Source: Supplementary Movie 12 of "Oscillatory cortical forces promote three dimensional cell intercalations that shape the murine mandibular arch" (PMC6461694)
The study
The authors image living, intact mouse embryos at about embryonic day 9 to 9.5 and ask how the mandibular part of the first branchial arch, a core of mesenchyme covered by a single-layered epithelium, acquires its shape. They combine live imaging with measurements of cell division, tissue mechanics and cell forces, and with mutants.

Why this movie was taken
It is the whole-arch view among several light sheet movies made at decreasing scales. The embryo is at the 20 somite stage and carries CAG::H2B-GFP, which labels nuclei green; no mutation or treatment is stated. It was embedded in agarose and kept at 37 °C. Single panel, sagittal view of the entire mandibular arch, with distal to the right. Frames are 10 min apart; the printed clock runs from 00:00:00 to 02:00:00 (13 frames). Scale bar 50 µm. The thin lines and ruled edges belong to the 3D display.

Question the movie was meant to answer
How do nuclei in different parts of the arch move relative to one another, and does the outline of the arch change over this period?

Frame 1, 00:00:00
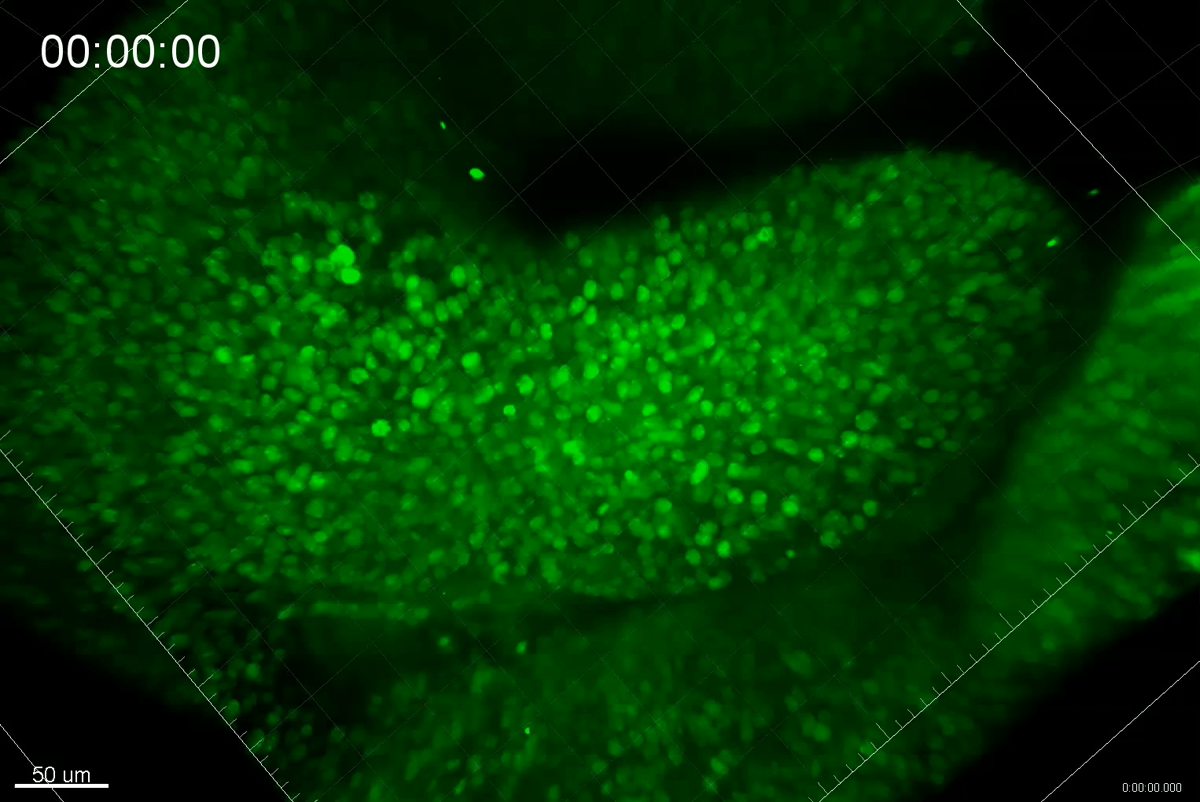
The mandibular arch at this stage is an outgrowth from the side of the head: a core of loosely packed mesenchyme, known from other work to be mostly neural crest around a mesodermal centre, wrapped in a single-layered epithelium. Its shape must come from how cells divide, move and exchange neighbours, and from how the two tissues push, pull and resist one another. H2B-GFP marks chromatin, so each nucleus reports its cell's position and can reveal mitosis, but membranes and forces stay unseen. The experiment asks whether cells rearrange differently along the arch, and whether that reshapes its outline within two hours.

The arch is already a distinct bud, broadly continuous with the head proximally and ending in a rounded distal tip. Its upper margin is concave midway, and a cleft separates its lower margin from neighbouring tissue, probably the second arch. Nuclei crowd the whole arch without obvious rows or files. They vary in brightness, which may reflect depth, reporter level or chromatin compaction; a few small, intense ones could be mitotic or dying, including a very bright pair near the proximal upper margin. This view alone cannot cleanly separate epithelial from mesenchymal nuclei, and one time point cannot show movement.

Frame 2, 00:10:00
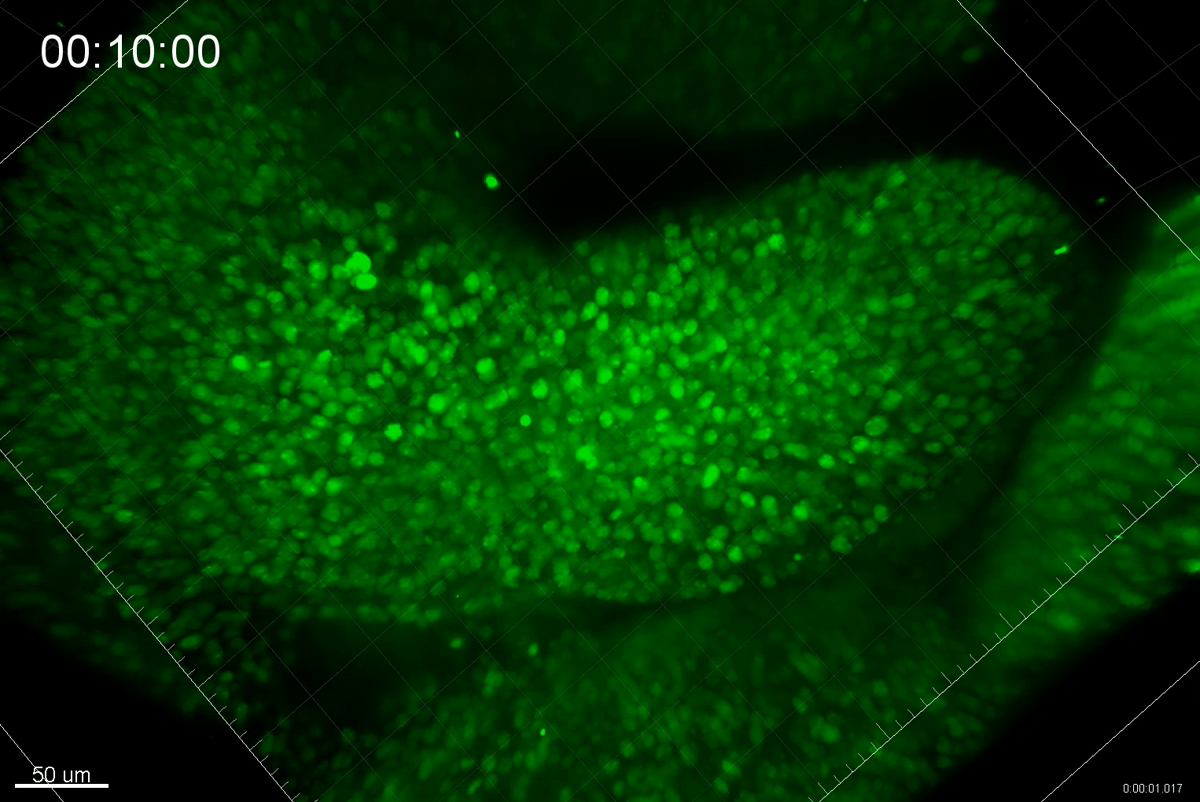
Over these ten minutes the arch cells largely keep their neighbours. Most nuclei move distally by about 5 to 9 µm, but the second-arch nuclei and the loose bright bodies outside the tissue shift in a similar way, so this is mainly the embryo drifting or tilting, not cells migrating. Recognisable groups in the proximal and middle arch keep nearly the same arrangement, and the concave upper margin and rounded tip are retained. Any cell rearrangement must therefore be slower than this interval, or too small to separate from the drift.

Chromatin gives some hints about cell fate. The very bright proximal pair stays together at similar spacing, which makes separating anaphase sisters unlikely; they could be dying cells or cells with unusually high reporter. In the proximal core, one nucleus remains compact and lobed, consistent with condensed mitotic chromosomes or fragmenting chromatin. A small intense nucleus distal to it looks rounder, perhaps pyknotic, but no division is clearly completed here.

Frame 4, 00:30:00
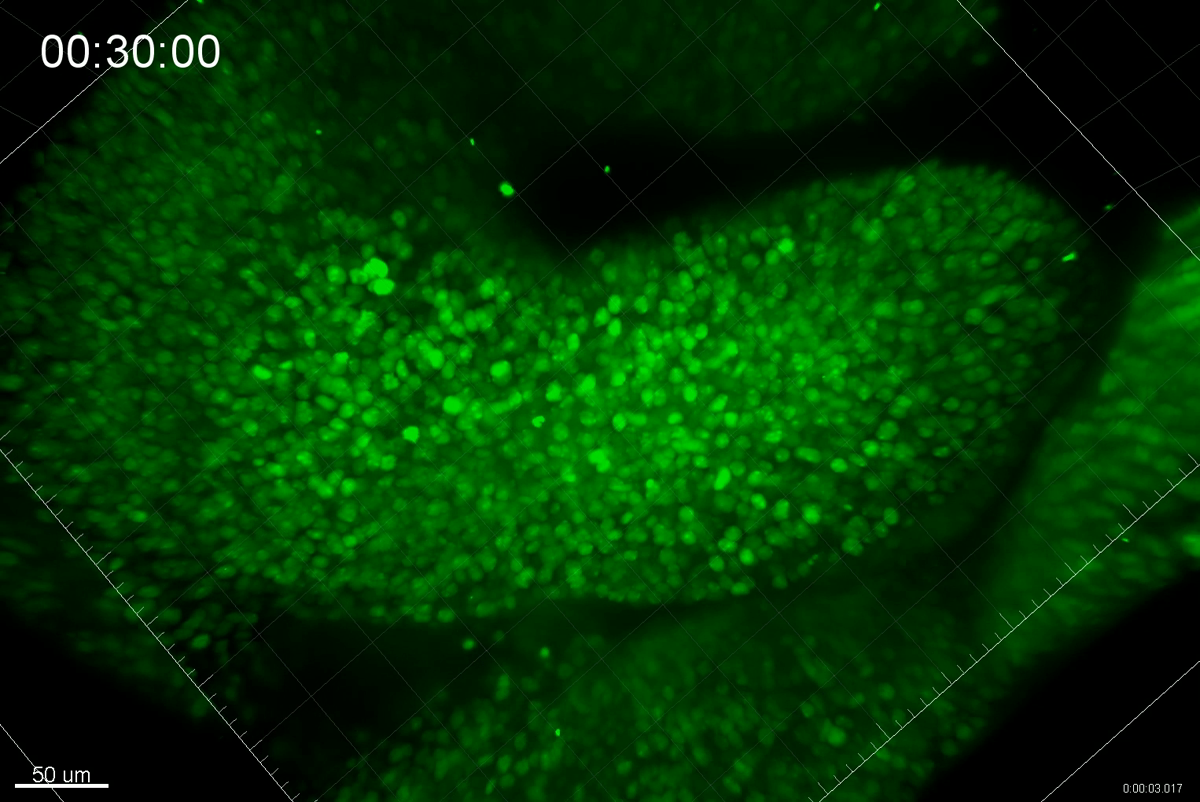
The arch cells again keep their neighbours, so over these twenty minutes the tissue behaves as one cohesive piece. Proximal nuclei shift distally by roughly 6 to 11 µm and those near the tip by only 4 to 5 µm, which would look like proximodistal shortening. However, loose bodies outside the tissue shift by about 8 µm beside the mid-arch and 4 µm beside the tip, so slow tilting of the embryo explains most of it. Nuclei along the upper margin also approach those along the margin facing the second arch, but by only about 1%, no more than the loose bodies approach one another. The concave upper margin and rounded tip persist, with no shape change that exceeds this background.

Chromatin is changing in single cells. In the mid-arch, the small, intense nucleus goes from round to irregular and then notched, consistent with a dying cell whose condensed chromatin is deforming. The lobed proximal nucleus stays compact, rounds up, then becomes irregular again without separating into daughters; it could be a prolonged mitosis, but death is now also plausible. The very bright proximal pair keeps its spacing, further weakening an anaphase reading.

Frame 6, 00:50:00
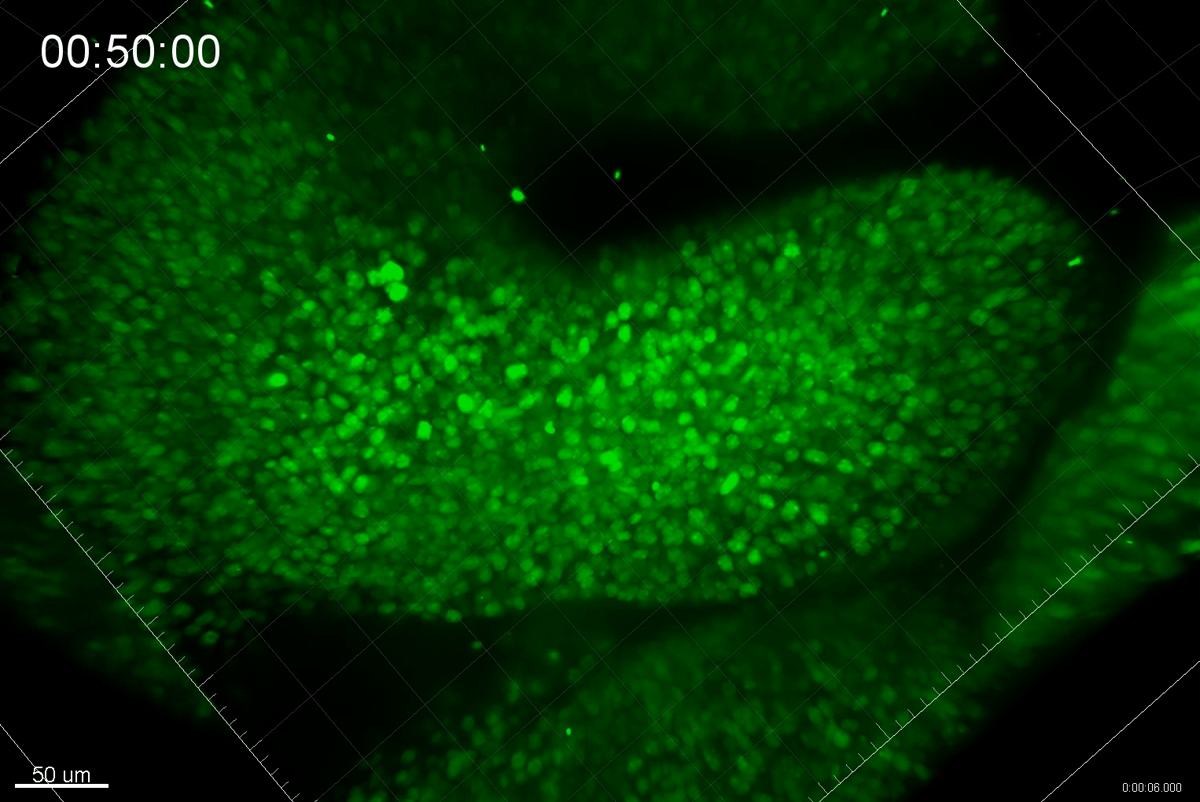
The middle of the arch is beginning to narrow. Nuclei along its upper margin move about 3 to 4 µm toward the second arch, while those along the opposite margin, from proximal to mid-arch, stay put or move up to 1.5 µm the other way. The two sides therefore close in on the core by about 2% in twenty minutes, against about 1.5% near the tip and 1.2% between loose bodies outside the tissue. The excess is small and tilt could still supply part of it, but movement toward the core from both sides is what tissue convergence would look like. The distal shift, 5 to 10 µm proximally and 2 to 4 µm distally, is largely shared by the loose bodies and remains mostly drift. Neighbouring nuclei stay recognisable throughout.

The lobed proximal nucleus becomes blockier and still has not separated into daughters, leaving stalled mitosis and death both possible. The small mid-arch nucleus stays condensed without scattering. Just below the bright pair, one nucleus goes from a coarse, mottled texture to a compact, spiky mass. Chromosomes condensing on entry into mitosis would do this, though a depth change could look similar.

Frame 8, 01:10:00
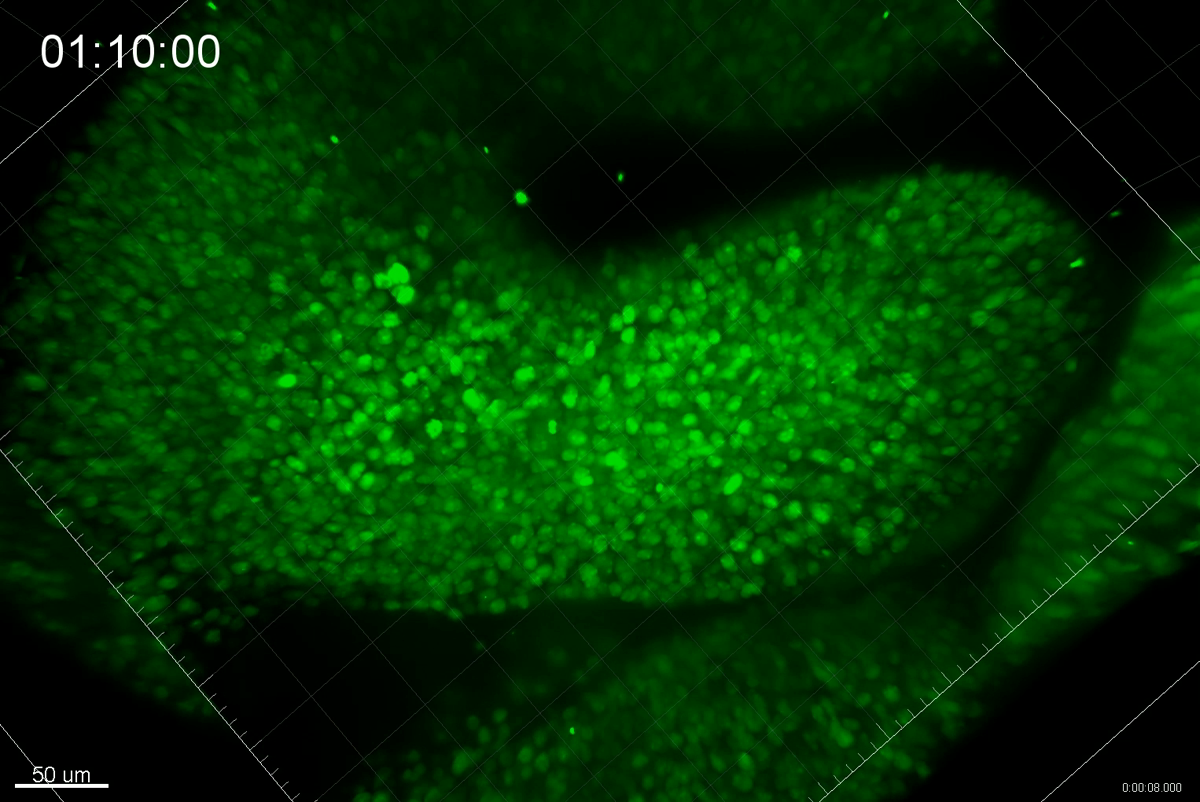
The drift has slowed, but the proximal and middle arch keeps narrowing. Nuclei along the upper margin there move about 1 to 2 µm toward the core and those along the margin facing the second arch about 0.5 to 1.5 µm toward it. That is about 1.6% narrowing in twenty minutes, twice that near the tip (0.8%) and nearly three times that between loose bodies (0.5 to 0.6%). A rigid tilt should fade together everywhere, so this regional difference favours real deformation, although one projection cannot exclude a rolling, curved surface. Distal displacement is now only about 2 to 4 µm proximally and 1 µm or less near the tip, with a similar gradient outside, so it gives little evidence of proximodistal compaction. Neighbours remain together, so the convergence is gradual rather than a streaming of cells.

The small condensed mid-arch nucleus lags its neighbours by 1 to 2 µm, so it may lie at another depth or be loosely attached. Its chromatin now looks pinched into two lobes. The lobed proximal nucleus stays compact and undivided. The nucleus below the bright pair becomes flatter without losing brightness, as a forming metaphase plate might, but no daughters appear. At the distal margin, a faint body appears at 01:00 and is brighter at 01:10.

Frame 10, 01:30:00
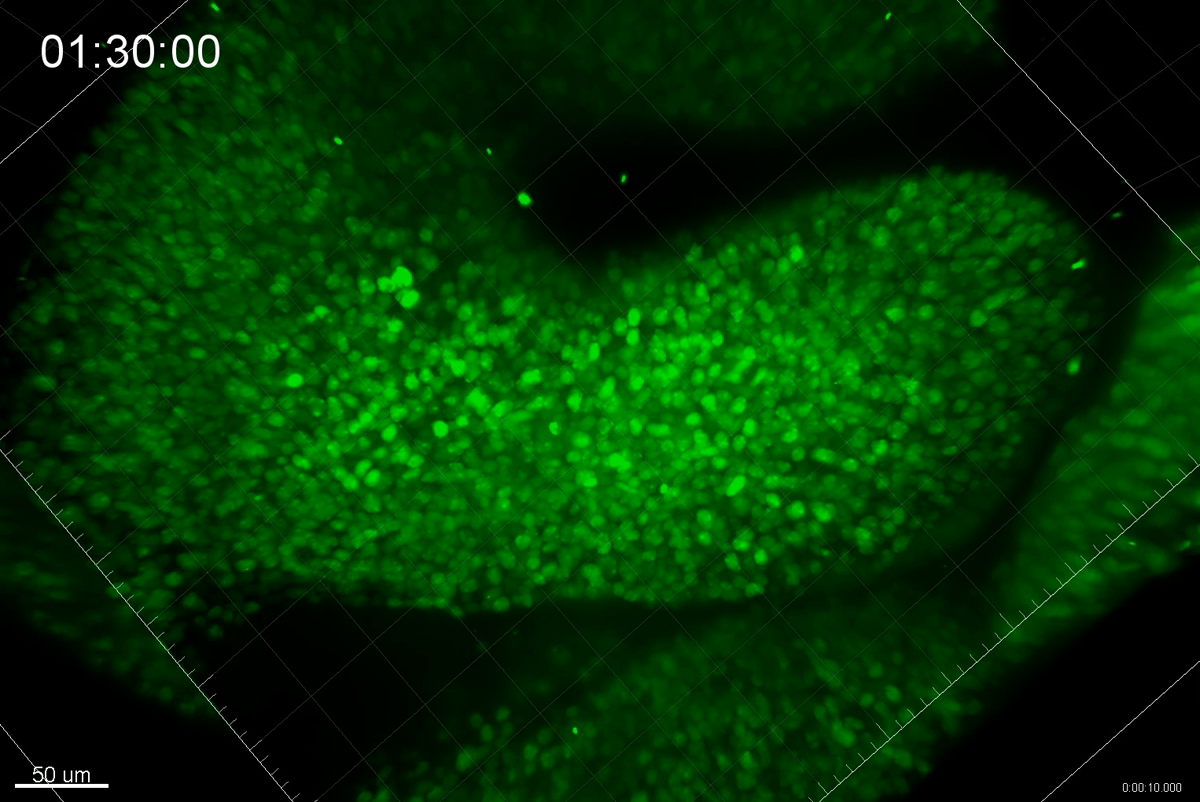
The narrowing of the proximal and middle arch continues while its surroundings settle, which makes drift or rigid tilt a poor explanation. In these twenty minutes nuclei along the upper margin of this region advance about 1 to 2 µm toward the core, and those along the margin facing the second arch move about 0.3 to 1.5 µm the opposite way. The region narrows by about 1.9%, but the distal arch by only 0.4% and the space between loose bodies by 0.3%. Groups of nuclei keep their neighbours, so the tissue may be converging by small shifts shared among many cells; exchanges of neighbours in depth would be hidden here. Distal drift is down to about 2 to 3 µm proximally and 1 µm or less at the tip.

At the distal margin, the faint body becomes intense and elongated along the edge, its total signal more than doubling. It could be an epithelial cell condensing its chromosomes, a dying cell, or debris turning into view.

The small mid-arch nucleus loses its two-lobed look and is now C-shaped, with its projected area almost unchanged. It has not split, which argues against division and fits a dying cell whose condensed chromatin deforms or turns. The lobed proximal nucleus is rounder and still undivided after 90 minutes, which makes normal mitosis unlikely and favours arrest or death.

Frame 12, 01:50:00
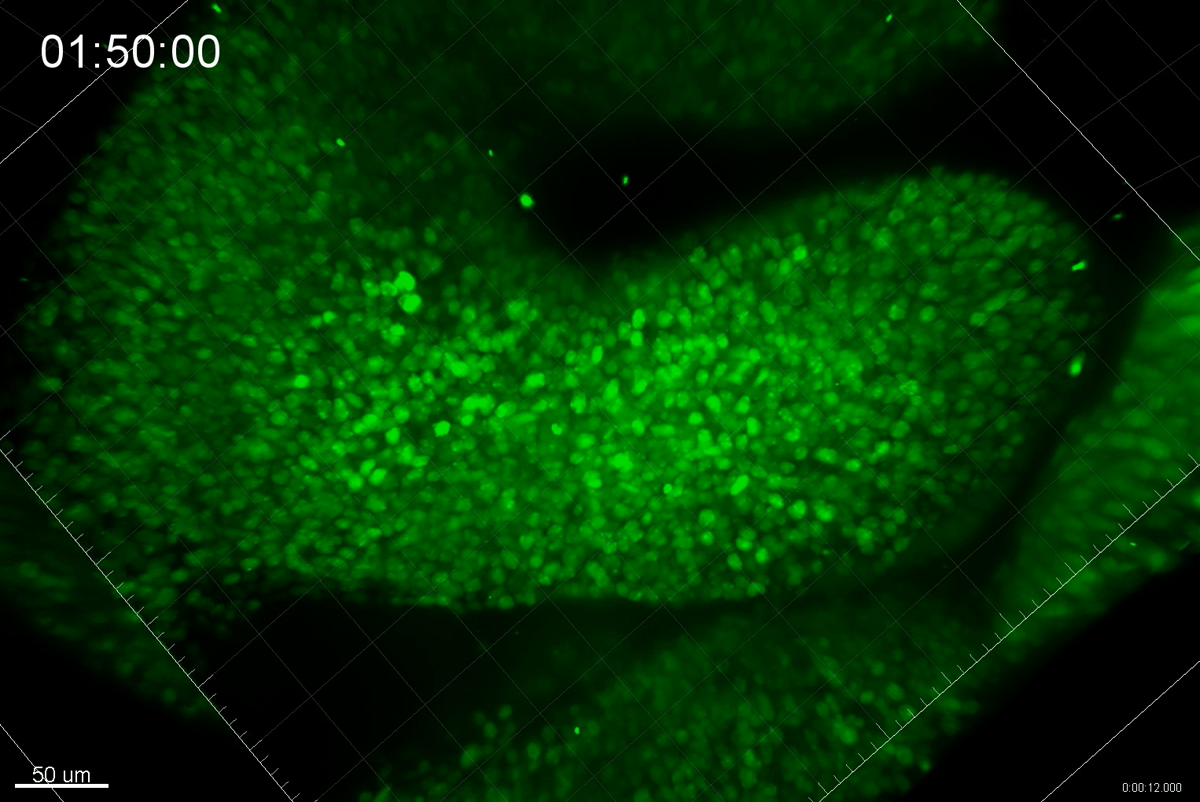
The mid-arch goes on converging even though the embryo has nearly stopped drifting. Its two margins close in by another 1.8% in twenty minutes, the same pace as in the previous interval, while the distal arch changes by about 0.5% and the loose bodies outside by 0.3%. Most of the inward movement comes from the upper margin, whose nuclei move about 2 µm toward the core; those facing the second arch move about 0.3 to 1 µm toward it. The concave waist therefore narrows while the rounded distal part keeps its width. Distal displacement, about 1.5 to 3 µm proximally and under 1 µm at the tip, adds little. Nuclei do not visibly spread apart along the arch to match the narrowing, so the tissue may be extending in depth, which this view cannot show. Individual neighbour exchanges also stay unresolved.

The small mid-arch nucleus remains C-shaped and notched at a similar size, still fitting condensed, dying chromatin. The lobed proximal nucleus rounds up and then becomes knobbly without dividing, again favouring arrest or death. The body at the distal margin keeps brightening and enlarging, its signal rising by at least 40%, but it stays single, with no separating chromosomes, so mitosis there remains unproven.

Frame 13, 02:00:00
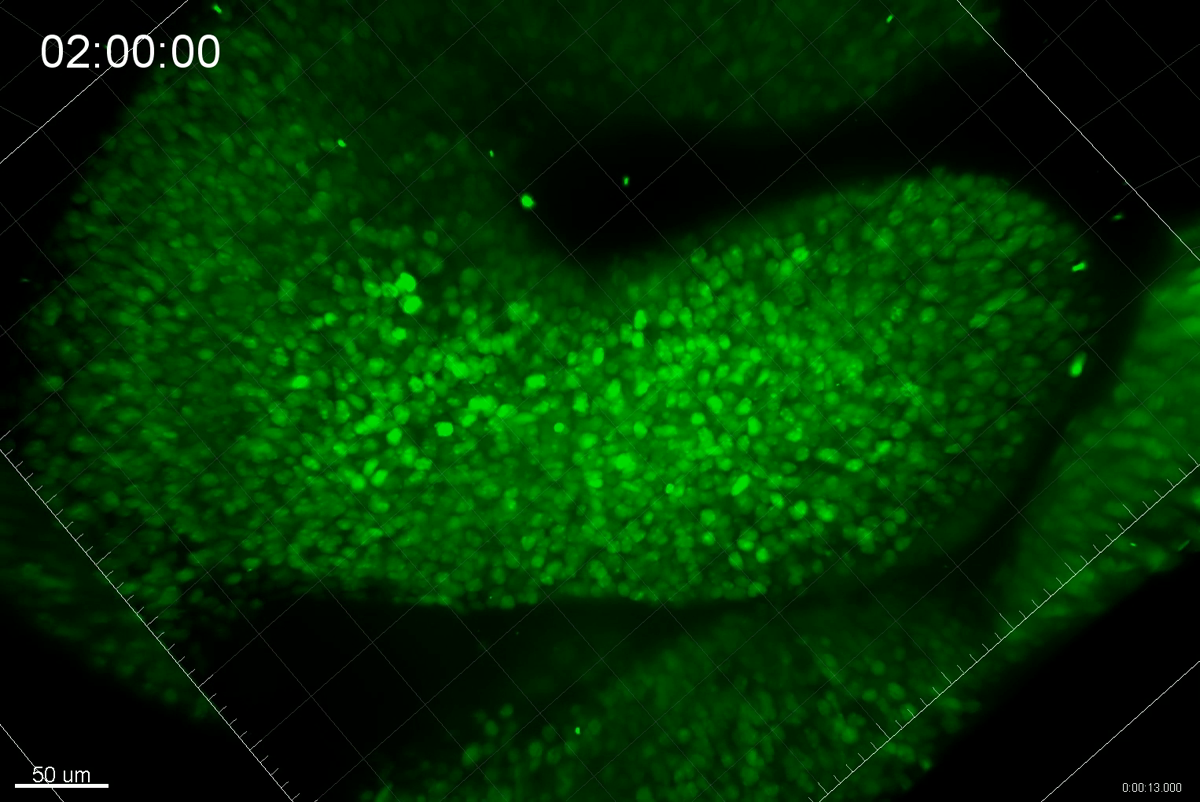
The arch ends the two hours with its middle still drawing in. In these last ten minutes the proximal to mid-arch narrows by about 0.7%, against 0.2% distally and 0.1% between loose bodies, while distal drift has fallen to about 1 µm or less everywhere. Since 01:10 this region has narrowed by about 4%, the distal arch by about 1% and the loose bodies by 0.7%. The arch therefore becomes slightly more waisted, with its distal bulb keeping its width. Neighbours stay together, including the cluster of three bright nuclei in the lower proximal core, so many small centripetal shifts, not cell streaming, carry the change. What drives it is not reported: nuclei moving inward fit tissue convergence, but slow mechanical relaxation of the mounted embryo could contribute.

The nucleus below the bright pair is now a compact, slightly elongated bright mass with no daughters, about 80 minutes after it condensed, so a mitosis there would be slow or stalled. The small mid-arch nucleus turns round again, so its notches were probably rotation or reversible deformation rather than break-up. The lobed nucleus remains compact and undivided at two hours, so arrest or death is still favoured. The bright body at the distal margin stays single and is still gaining signal.

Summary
The mandibular arch is a mesenchymal core wrapped in epithelium; its shape should depend on how cells divide, move and exchange neighbours, and on the forces between the two tissues. H2B-GFP reports only nuclei, so this movie tests movement and leaves forces and membranes unseen. From 00:00 to 02:00 the whole arch shifts distally, by about 25 to 40 µm proximally and 13 to 15 µm near the tip, mostly before 01:10. Loose bodies outside share much of that gradient, so embryo drift and tilt probably explain most of it. On top of the drift, nuclei in the proximal and middle arch move toward the core from both margins. This narrowing exceeds the background from about 00:50 and continues after the embryo settles, while the distal part barely changes. Recognisable groups keep their neighbours. No division is convincingly completed. In the core, a lobed nucleus stays compact for two hours, and a small condensed nucleus probably belongs to a dying cell. A body at the distal margin appears at 01:00 and brightens to the end.

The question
Nuclei do move differently along the arch, and the outline changes slightly. Over two hours the proximal and middle arch narrows by about 10%, the distal arch and the space between loose bodies each by about 5%, so roughly half the mid-arch narrowing is not shared background. The later period is clearest: from 01:10 to 02:00 the mid-arch narrows by about 4%, the distal arch by 1% and the loose bodies by 0.7%. Its waist goes from about 188 to 181 µm while the distal bulb stays near 213 µm. The movements are centripetal, as in tissue convergence, with no streaming. No matching proximodistal lengthening is seen, so any extension may lie in depth. One projection cannot fully exclude a rolling, curved surface or relaxation after mounting, and neighbour exchange stays unresolved; drift-corrected three-dimensional tracking would settle these.

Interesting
1. The lobed core nucleus stays compact without dividing for two hours, and the small mid-arch nucleus stays condensed, changing between round and notched. Both could be dying cells, or the lobed one an arrested mitosis. Another nucleus, below the bright pair, goes from mottled to compact by 00:40 to 00:50 and has no daughters by 02:00. Confidence is moderate for abnormal chromatin in the first two, low for cause. Phospho-histone H3 and cleaved caspase-3 staining, or a live caspase reporter, would separate these.

2. At the distal margin, a body appears at 01:00 and gains signal in every later frame, more than threefold from 01:10 to 02:00, without dividing. It could be an epithelial cell being extruded or condensing its chromatin, or debris turning into view. Confidence is high that it brightens, low for what it is. Faster imaging with a membrane marker would show whether it belongs to the epithelium.

3. The cleft below the proximal arch looks wider and cleaner between 00:00 and 01:10, as intervening nuclei disappear from view. The arches could be separating, but tilt exposing the cleft is more likely. Confidence is moderate that the view changes, low that the tissue does. Registered volumes, measuring cleft width in three dimensions, would decide.

